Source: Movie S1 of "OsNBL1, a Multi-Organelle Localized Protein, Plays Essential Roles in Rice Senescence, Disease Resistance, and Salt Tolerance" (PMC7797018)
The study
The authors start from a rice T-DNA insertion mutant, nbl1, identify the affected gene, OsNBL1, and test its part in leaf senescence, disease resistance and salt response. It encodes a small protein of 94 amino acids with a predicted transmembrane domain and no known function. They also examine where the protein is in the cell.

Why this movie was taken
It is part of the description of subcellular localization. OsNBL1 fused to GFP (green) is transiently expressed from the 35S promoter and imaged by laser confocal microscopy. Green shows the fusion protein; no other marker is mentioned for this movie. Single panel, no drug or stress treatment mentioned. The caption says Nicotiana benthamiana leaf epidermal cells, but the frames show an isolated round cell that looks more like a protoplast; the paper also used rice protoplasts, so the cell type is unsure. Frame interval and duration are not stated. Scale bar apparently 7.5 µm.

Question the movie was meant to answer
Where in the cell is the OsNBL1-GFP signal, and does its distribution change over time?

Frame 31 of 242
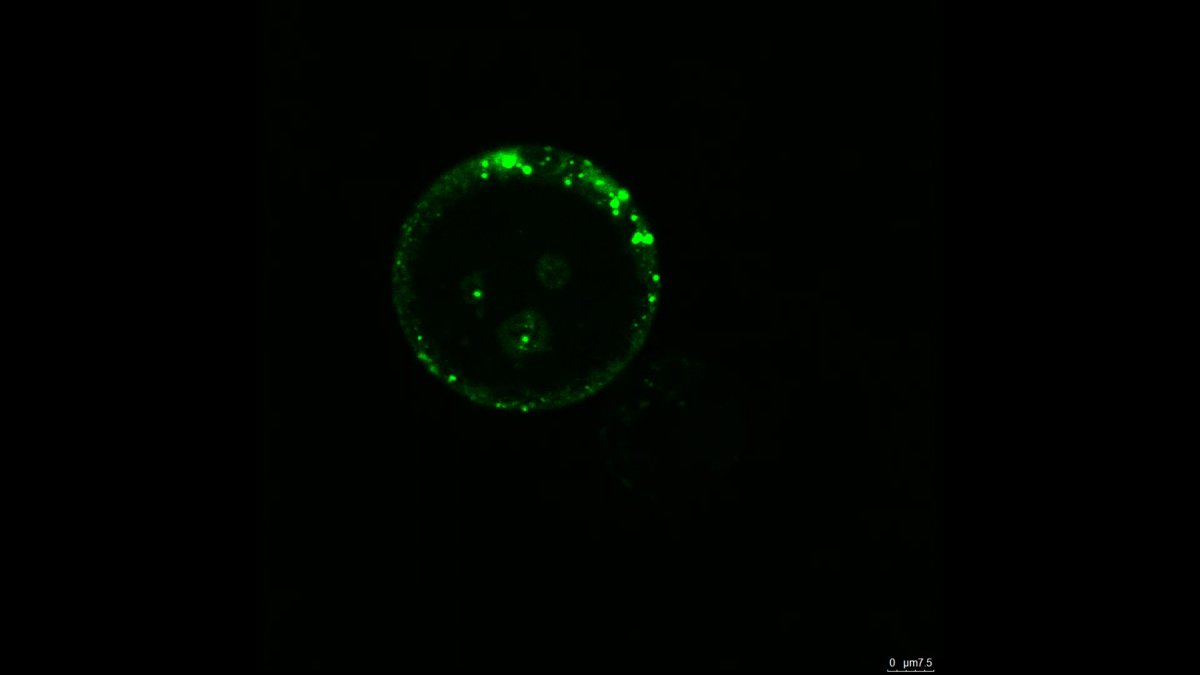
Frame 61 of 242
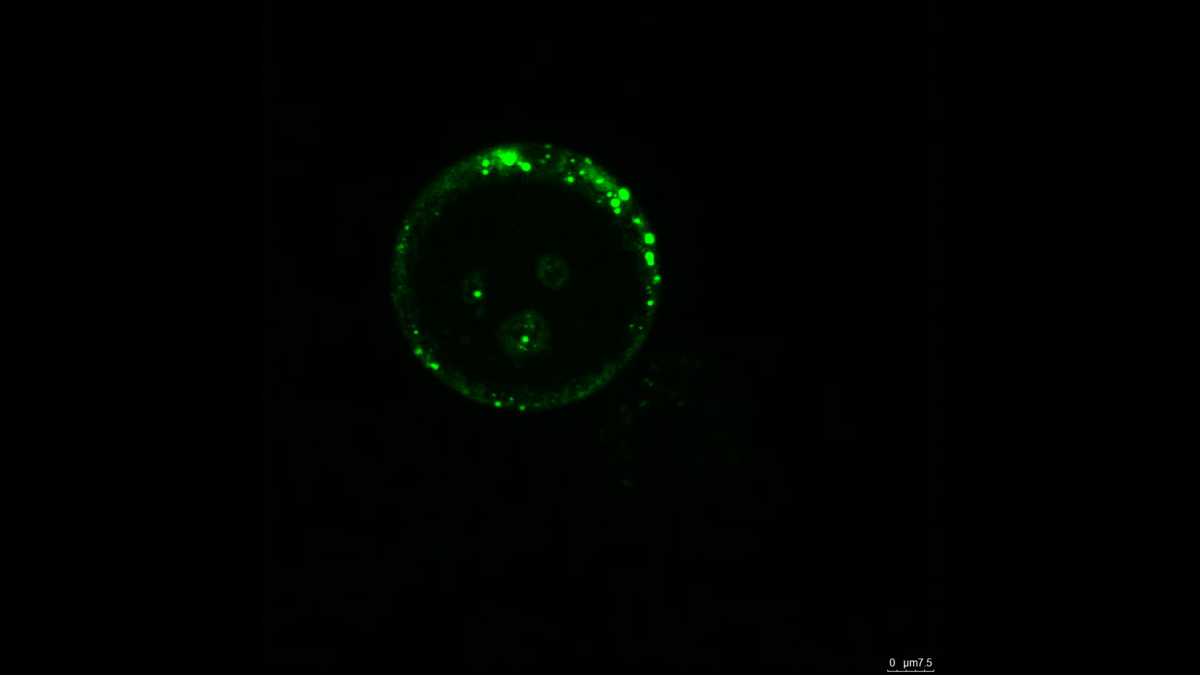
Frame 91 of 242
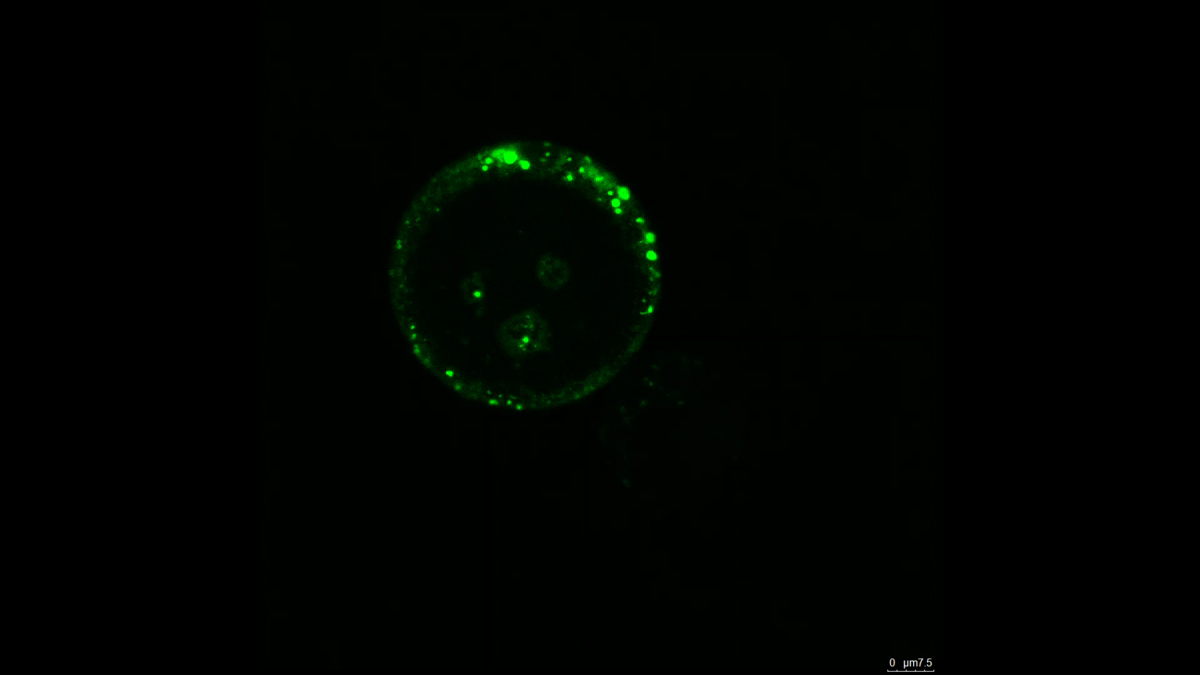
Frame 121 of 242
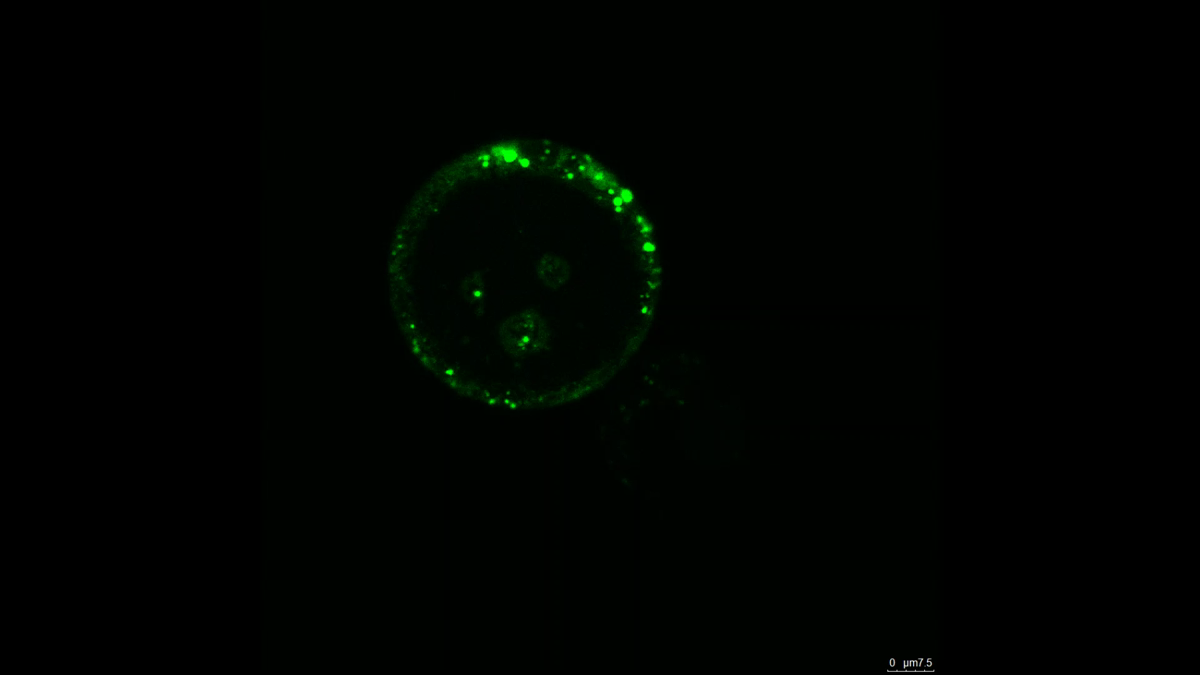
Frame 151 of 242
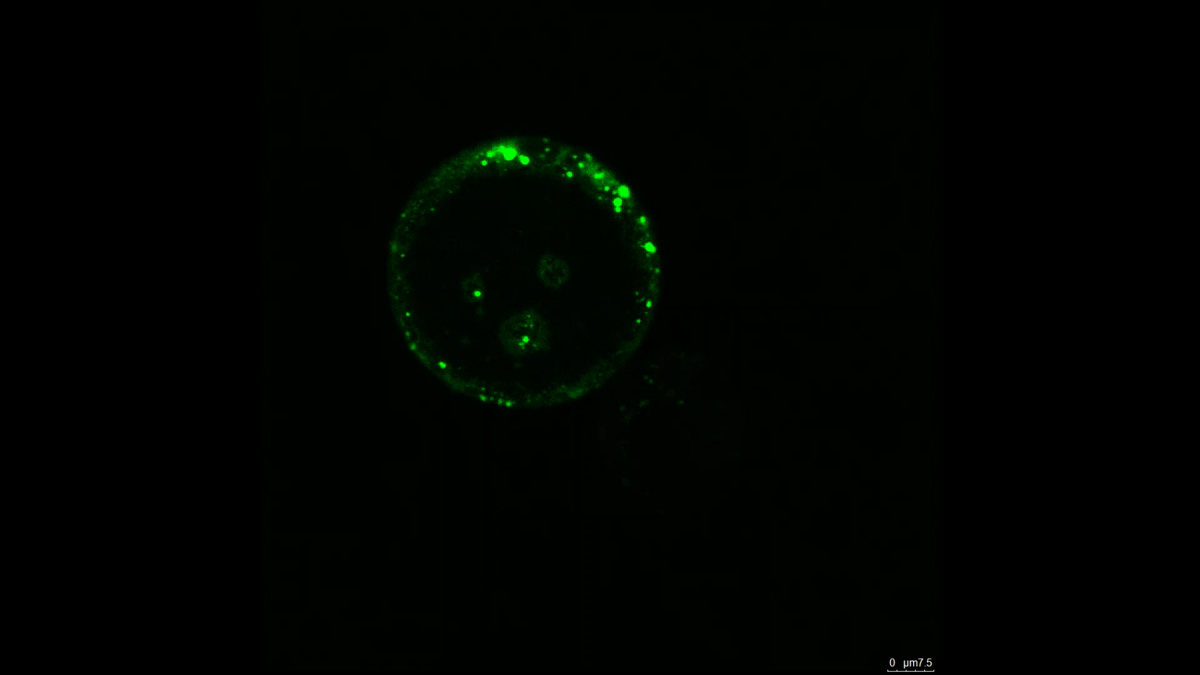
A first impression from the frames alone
One bright OsNBL1-GFP body shuttles quasi-periodically over a shrinking range. Seen: tracked by eye, this body turns at about frames 14–21, 61–76, 91–121, 165 and 206, and is still on its next return leg at 241. Turns of the same kind are roughly 90–105 file frames apart, or about 9–10 distinct images. Excursions shrink from about 4 µm to about 2.5 µm and then 1.4–1.8 µm. The notes treat each reversal separately, as track switching or local flow. Inference: similar spacing with falling amplitude would fit a body on an elastic tether, or a local flow that alternates, better than independent random runs. Limits: only about two and a half cycles, eye-estimated positions, slow outline drift not removed, least certain identity in the first images, and unseen motion between images, so aliasing or a confined random walk could look similar.

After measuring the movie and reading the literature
One bright spot reverses repeatedly; rhythm unproven
In the one cell filmed, one bright dot of the rice protein OsNBL1-GFP moves back and forth along the cell edge over a shrinking distance, but about two and a half cycles are too few to tell a rhythm from an organelle that runs and reverses at random in a small area.

Plant organelles commonly run, pause and turn round. The question is whether one bright OsNBL1-GFP body does something more regular. What cannot be tested comes first: there is one cell, no second movie, no actin or ER marker, no inhibitor and no frame interval, so cause and mechanism are open.

The back-and-forth is real for this one body. The file holds 25 distinct images. After correcting for drift and nearly 3% swelling of the outline, the body turns at images 2, 6, about 9-12, 16 and 20. Its legs are about 4.1, 2.8, 1.4, 1.9 and at least 1.1 µm. Interior landmarks step by 0.04 µm per image against its 0.76 µm. From image 2 on, nothing nearby is bright enough to be mistaken for it; only the first step has a competitor.

Whether it is rhythmic cannot be settled. The best period is 9.1 images. A walk without memory is a poor match (LR p <= 0.002). A body that tends to keep its direction does better: walls plus persistence give as good a sine wave in 6-18% of runs, a fitted non-oscillating model in 11% and random run-and-reverse models in 2-18%. Some measurements lean towards a rhythm. The two halves of the track have similar periods, 9.1 and 10.5 images, a joint match seen in 1.4-8% of persistent nulls, and the LR statistic against persistent boxes gives 0.013-0.106. It is also the most periodic of 29 bright rim tracks. But it was chosen by eye for its turns, which makes all these values too small. The shrinking range (p = 0.016-0.026, windows chosen afterwards) has the same weakness.

The proposed mechanisms fare no better. Flow in the outer cortex does not follow the body (correlations -0.12 to 0.23, with injected flow recovered at 0.89-0.96). At the body's own depth the test is weaker (-0.05 to 0.26; recovery 0.59-0.73), so a narrow deep flow survives. A passive elastic tether would be overdamped and should not ring, by established physics; something active would have to push.

The paper says only that the puncta move; Fig. 7 shows stills, and Fig. S8 could not be opened. The nearest paper I opened describes single mitochondria reversing in root hairs. What remains new is a few similarly spaced turns of one body. The likeliest reading is ordinary persistent, confined organelle movement. Longer, faster recording of many bodies with actin labelled, with and without latrunculin B, would decide.

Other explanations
Active oscillator, such as opposing motors or a motor pulling against a tether (about 15%): supported by the split-half agreement, the complex AR(2) fit and the rank of 1 in 29. Against: about 2.5 cycles, 1 body, chosen for its turns; persistent nulls often match.

Local alternating flow (about 10%): masked flow in five windows correlates with the body's steps at -0.44, -0.02, -0.19, -0.14 and 0.24; the body's own window gives 0.997. By depth, the outer layer (2-9 px) gives -0.12 to 0.23 and recovers injected flow at 0.89-0.96, so comoving outer-layer flow is disfavoured. At the body's own depth (9-19 px) it gives -0.05 to 0.26, but injected flow is recovered at only 0.59-0.73, so narrow deep flow is not excluded. A faint punctum moves from 117.8 to 122.8° in images 6-12 while the body goes from 135.5 to 127.4°.

Aliasing of faster motion (about 8%): interval unknown; streaked puncta in image 11 show fast movement within one scan.

Passive elastic tether alone (about 2%): not tested directly. Established physics: a micrometre-sized body in cytosol is overdamped and relaxes without overshoot, so a spring could confine it but not make it ring.

Drift, repeated frames, identity swap as the source of the turns: rejected.

Shrinking range as a real trend: early/late ratio 2.13, p = 0.016-0.026 with windows chosen afterwards; suggestive only.

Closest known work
Nearest, PMC3953408 (opened, passages read): mitochondria in Arabidopsis root hairs; in 16 s, 19 turned on actin loops, 11 reversed on straight cables and 12 reversed without obvious cables. Same: single plant organelles reverse. Differs: other organelle and cell, actin labelled, no repeated cycle of one body. What is left as new is only five successive turns of one OsNBL1-GFP body with similar spacing.

PMC13680970 (opened, passages read): N. benthamiana organelles alternate linear runs and wiggling pauses; weighs motors, organelle contacts and flow. Differs: population statistics, no periodicity in the passages read.

PMC5853478 (opened, passages read): Golgi-ER tethering with optical tweezers. Same: a tether can confine. Differs: imposed pulling, no spontaneous shuttling in the passages read.

PMC7797018 (source, opened): says only that the puncta move.

Other hits were seen as titles and openings only; none described periodic shuttling of a plant organelle.

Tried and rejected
- Drift and swelling as the source of reversals: rejected.
- Identity swap at the turns: rejected for images 2-24; one competitor at the step 0 to 1.
- Memoryless confined walk as a sufficient null: rejected.
- Shared movement of the whole rim: most of the 28 other bright tracks do not follow the body. Exceptions are detrended correlations of 0.66, 0.69 and 0.54 with tracks starting at 2.6°, 302° and 133°, and -0.53 at 267°; these tracks drift one way, jump or are swap-prone, so I claim no coupling and cannot fully exclude it.
- Outer-layer flow: disfavoured; deep flow only weakly tested.
- Simple multiplicity correction: treating all 29 tracks as equally mobile gives a family-wise p of 0.97 (0.30 for 3 tracks). Too harsh, as most bodies barely move, but it shows selection matters.
- Fig. S8 image: unavailable.

